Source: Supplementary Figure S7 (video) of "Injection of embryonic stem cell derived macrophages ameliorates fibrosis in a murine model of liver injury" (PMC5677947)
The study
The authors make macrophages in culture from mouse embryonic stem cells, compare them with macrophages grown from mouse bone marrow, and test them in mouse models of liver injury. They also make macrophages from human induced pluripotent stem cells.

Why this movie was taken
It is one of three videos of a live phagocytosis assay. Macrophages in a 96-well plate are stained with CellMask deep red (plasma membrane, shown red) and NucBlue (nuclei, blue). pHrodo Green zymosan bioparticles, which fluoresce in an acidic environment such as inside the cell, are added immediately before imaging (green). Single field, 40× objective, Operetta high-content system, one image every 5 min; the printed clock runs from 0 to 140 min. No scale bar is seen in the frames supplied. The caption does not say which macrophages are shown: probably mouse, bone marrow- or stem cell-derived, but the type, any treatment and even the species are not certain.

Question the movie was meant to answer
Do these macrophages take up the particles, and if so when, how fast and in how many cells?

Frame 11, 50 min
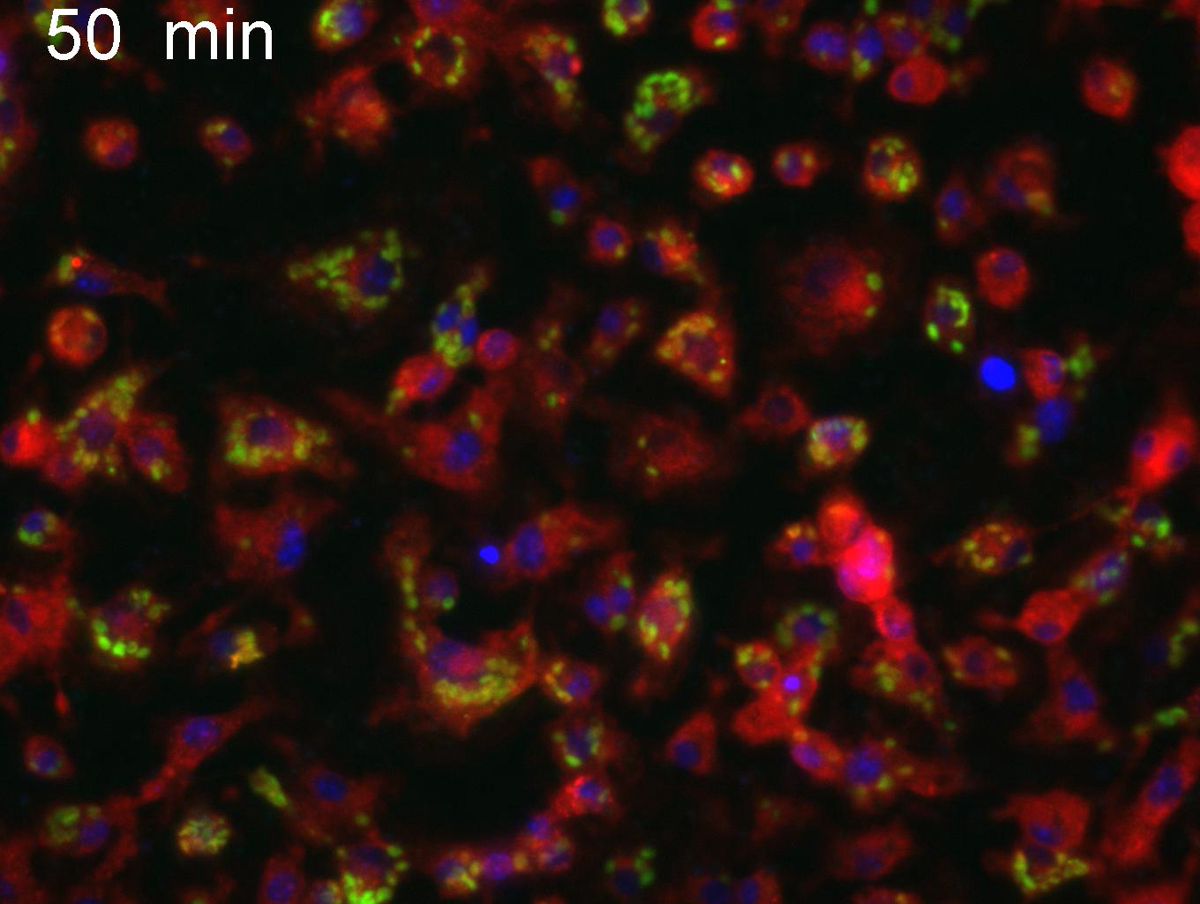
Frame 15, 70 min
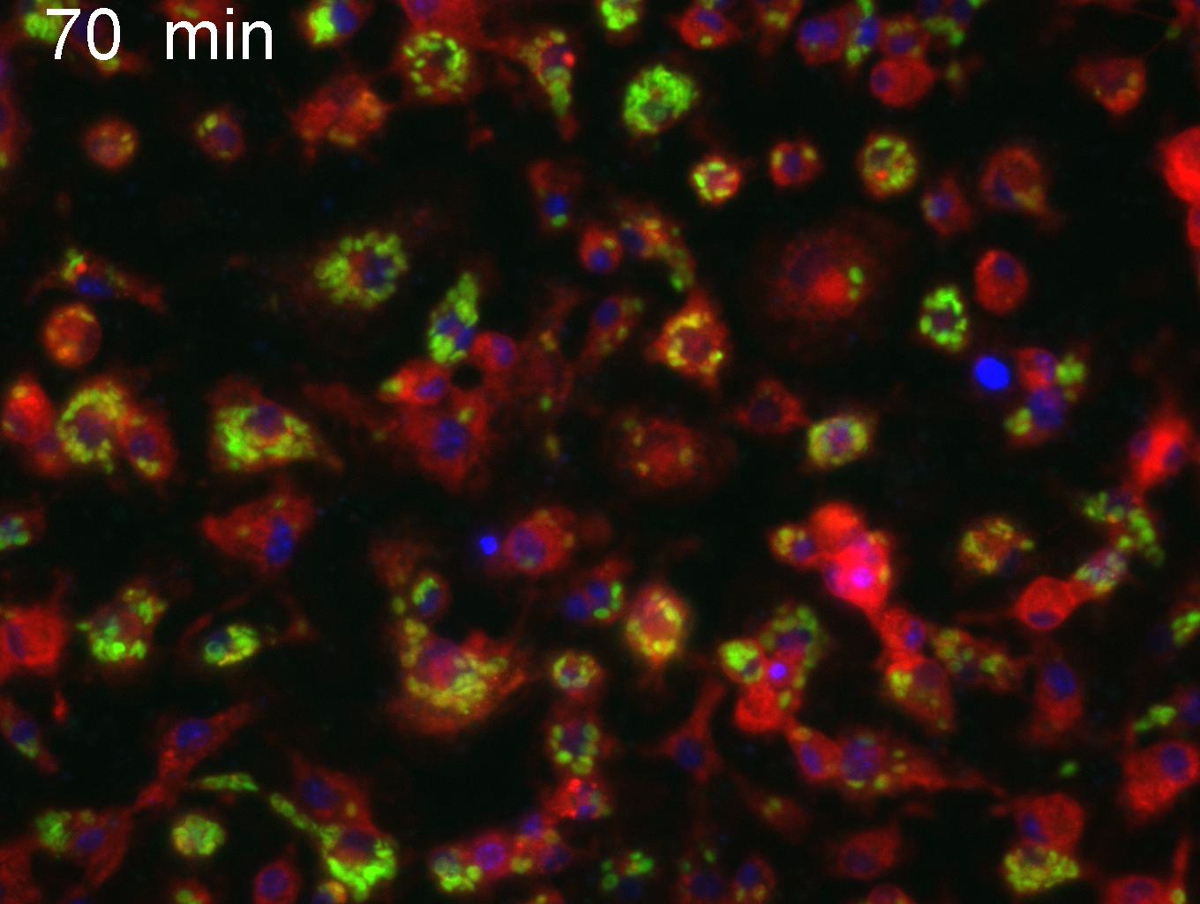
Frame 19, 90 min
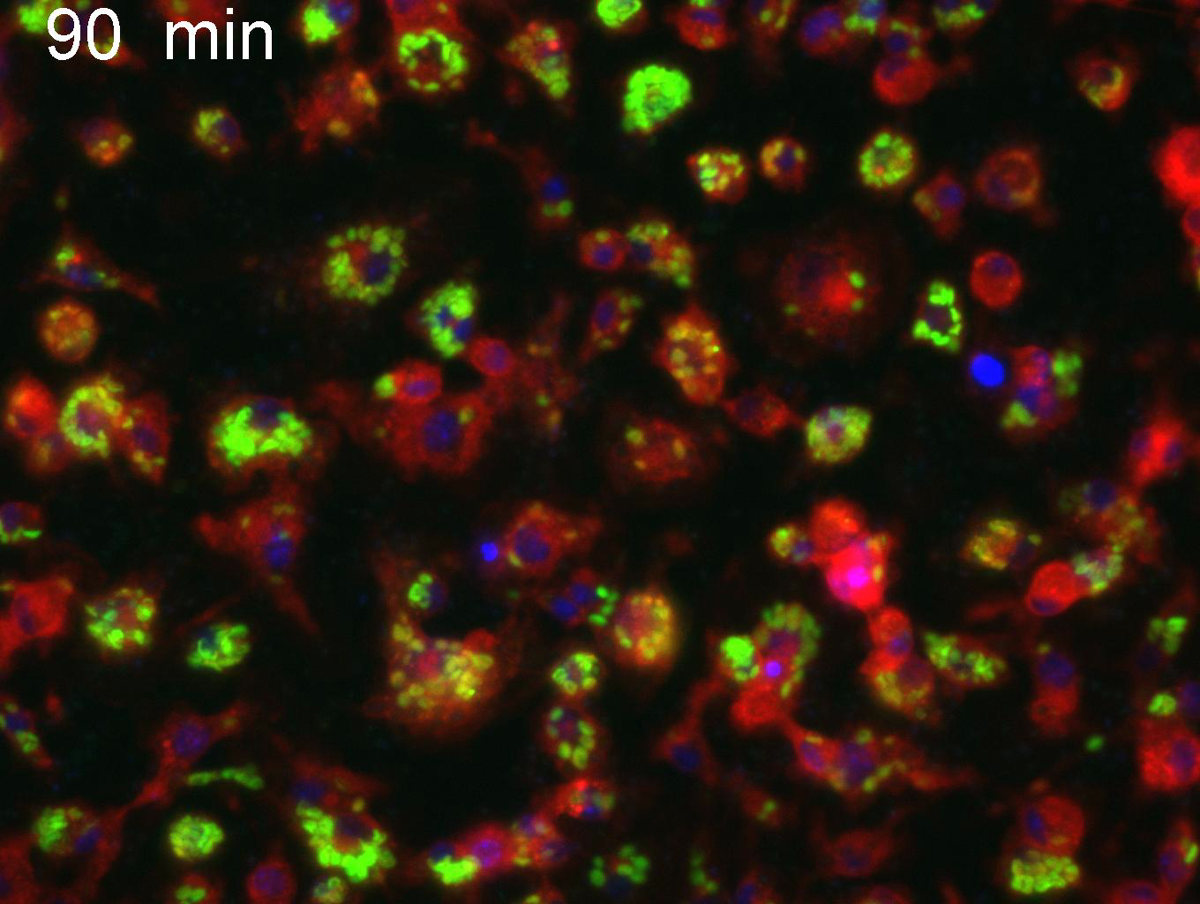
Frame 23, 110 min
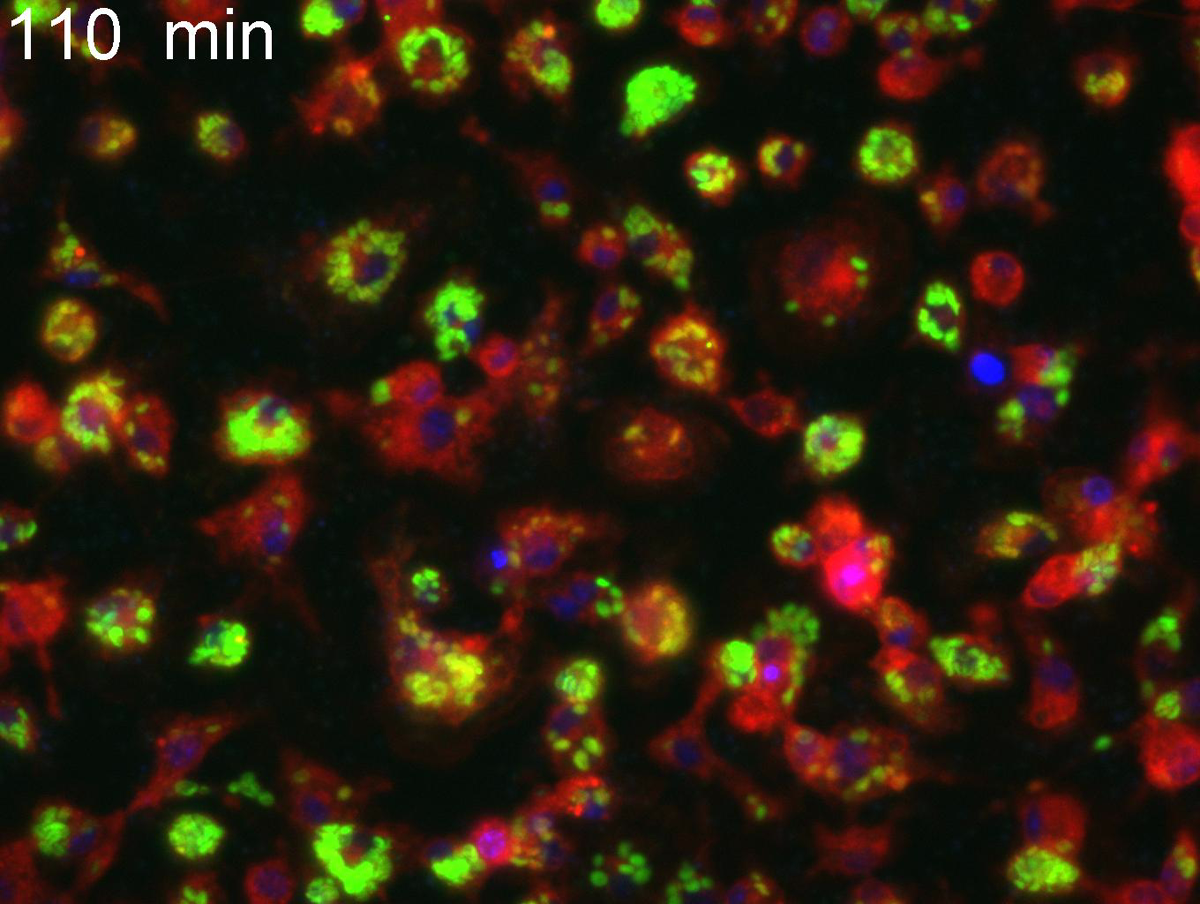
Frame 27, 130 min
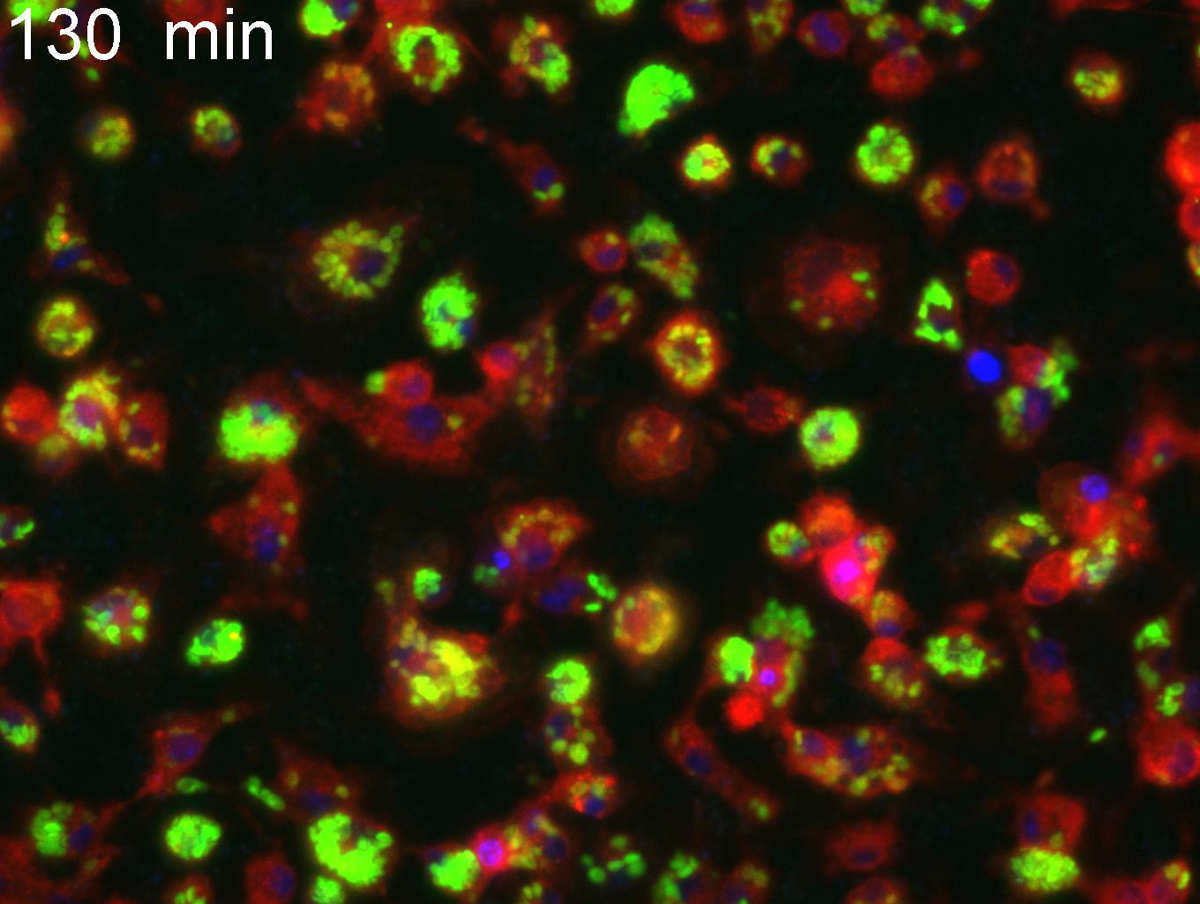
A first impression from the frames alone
Phagosome signal collapses across a whole cell before its nucleus condenses and its membrane swells. Frames: the cell's many pHrodo puncta are bright to about 80 min. They dim together at 85-90 min, CellMask then spreads through the cell, the nucleus is small and round by about 95-100 min, and a pale dome with blebs follows. The touching loaded cell keeps its signal, so bleaching or a field-wide focus change is unlikely. Knowledge: pHrodo dims when the compartment loses acidity. Inference: cell-wide loss of the pH gradient (pump failure, phagosome leakage or plasma membrane failure) comes before visible death by one to three frames. The order could mean phagosome failure triggers death, or that it is the earliest visible sign of it. This is one cell, so the cause is open.

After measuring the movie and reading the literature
One zymosan-filled macrophage loses particle glow while dying
In one zymosan-filled macrophage in one of three films, all the acid-sensing particles faded in place over about 10 to 15 minutes while the cell rounded, swelled and took up more dye; the fading is clear about five minutes before the nuclear change, which is a single time step, so a separate earlier step is not established.

What the movie cannot test comes first: there is no impermeant dye, no pH-independent particle label and no rupture reporter, and images are 5 min apart. Cause and mechanism stay open. The count is one cell in one of three movies.

The event is real. In the M2-activated mouse ES-derived macrophages of Supplementary Figure S7, one cell near the right edge fills with zymosan until about 80 min, then its particles fade together. Green falls from 104 to 49 in the left cluster and from 165 to 85 in the right between 80 and 90 min. None of 124 other tracked green clusters in the field fell by 40% over 80-95 min; the worst fell 15%. Outlines of the particles stay in place, the touching loaded cell keeps brightening and the dying nucleus sharpens. Bleaching, focus and scaling do not explain it.

The order is only partly as claimed. Against control cells, pHrodo loss is clear at 85 min and NucBlue brightening is borderline at 85 and clear at 90 min. That is one frame of lead. CellMask cannot be ordered, because red rises across the field: the cytoplasmic rise at 80-90 min lies within the control range, and one region exceeds it even before the pHrodo loss. The dome starts to grow at 85-90 min, so swelling does not follow the loss. The nucleus shrinks late, below baseline only from about 120 min; at 95-100 min it is round and slightly enlarged.

The best reading is one lytic-type death, with phagosome pH collapsing within one or two frames of membrane failure. Slow dye accumulation could produce the one-frame lag, but phagosome failure first is not excluded. Imaging stress and PBS incubation are possible causes of the death.

It does not repeat. The screen found nothing comparable in S5 or S6, and all flagged tracks in views were single or moving particles; S6 has little uptake. Other heavily loaded cells viewed stay bright.

Figures 1, 2 and 3 and the passages read report population uptake ratios only. The nearest opened work is loss of lysosomal acidity with intact structure in macrophage pyroptosis; zymosan-loaded monocytes swell and die, fungal phagosomes can lose pHrodo signal, and permeability coincides with swelling in pyroptosis. What is left as new is this combination in one cell. By inference, a cell that dies in such an assay could be under-counted as phagocytic although full of particles.

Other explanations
1. Phagosome leakage or rupture first, triggering death: about 20%. For: pHrodo loss clear one frame before NucBlue, half-change 90 against 110-115 min, left cluster fades slightly ahead of the right. Against: swelling starts at the same frames; other heavily loaded cells viewed stay bright, which speaks against load alone being enough.
2. Pump failure or ATP loss with intact phagosomes: about 8%. Cannot be separated from rival 1 here.
3. Imaging artefact or particles leaving or taken by the neighbour: about 2%. Against: 0 of 124 control clusters collapse, nucleus sharpens, particle outlines remain.
Phototoxicity or PBS incubation as the cause of death is not excluded.

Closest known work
Nearest opened, PMC2775945 (passages): anthrax lethal toxin causes loss of lysosomal acidity in macrophage pyroptosis while lysosomes look structurally intact; LMP may be up- or downstream of the inflammasome. Same: loss of acidity with intact structures in dying macrophages. Differs: toxin, acridine orange by flow cytometry.
PMC3694118 (passages opened): zymosan-loaded human monocytes swell and die in phase-contrast video. Same: zymosan, swelling, death. Differs: no pH readout, neutrophils present.
PMC9538179 (passages opened): pHrodo-labelled fungi in THP-1 cells; some Cryptococcus phagosomes acidify then lose acidity, correlated with permeabilisation. Differs: live pathogen, individual phagosomes.
PMC5682879 (passages opened): in single-macrophage pyroptosis permeability coincides with swelling, before lysis. Differs: no phagosome pH.
PMC7150486, PMC10459729 (abstracts only): LMP and necrosis.
Left as new: only the combination in one cell, whole-cell pHrodo-zymosan dimming timed against swelling and nuclear brightening.

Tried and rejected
My own earlier claim that CellMask and NucBlue start with pHrodo, based on z scores against the cell's own baseline, was narrowed after the control test: NucBlue is one frame later and CellMask cannot be ordered. A pixelwise collapse screen flagged most moving cells and was discarded for peak tracking. A load-versus-death test was not attempted: one event. Three left-side nuclear hits (near x 82, 262, 110) were blue-green specks beside bright particles. A cell near (494,844) with a brightening nucleus, and one in S6, carry few particles and show no pHrodo loss to test: dying-type nuclear change can occur without it being testable. Nuclear brightening alone is not specific: 6 of 77 control blue tracks more than double by the end. Particle transfer to the neighbour: outlines remaining argue against it. First registration script failed on an import and was rerun.

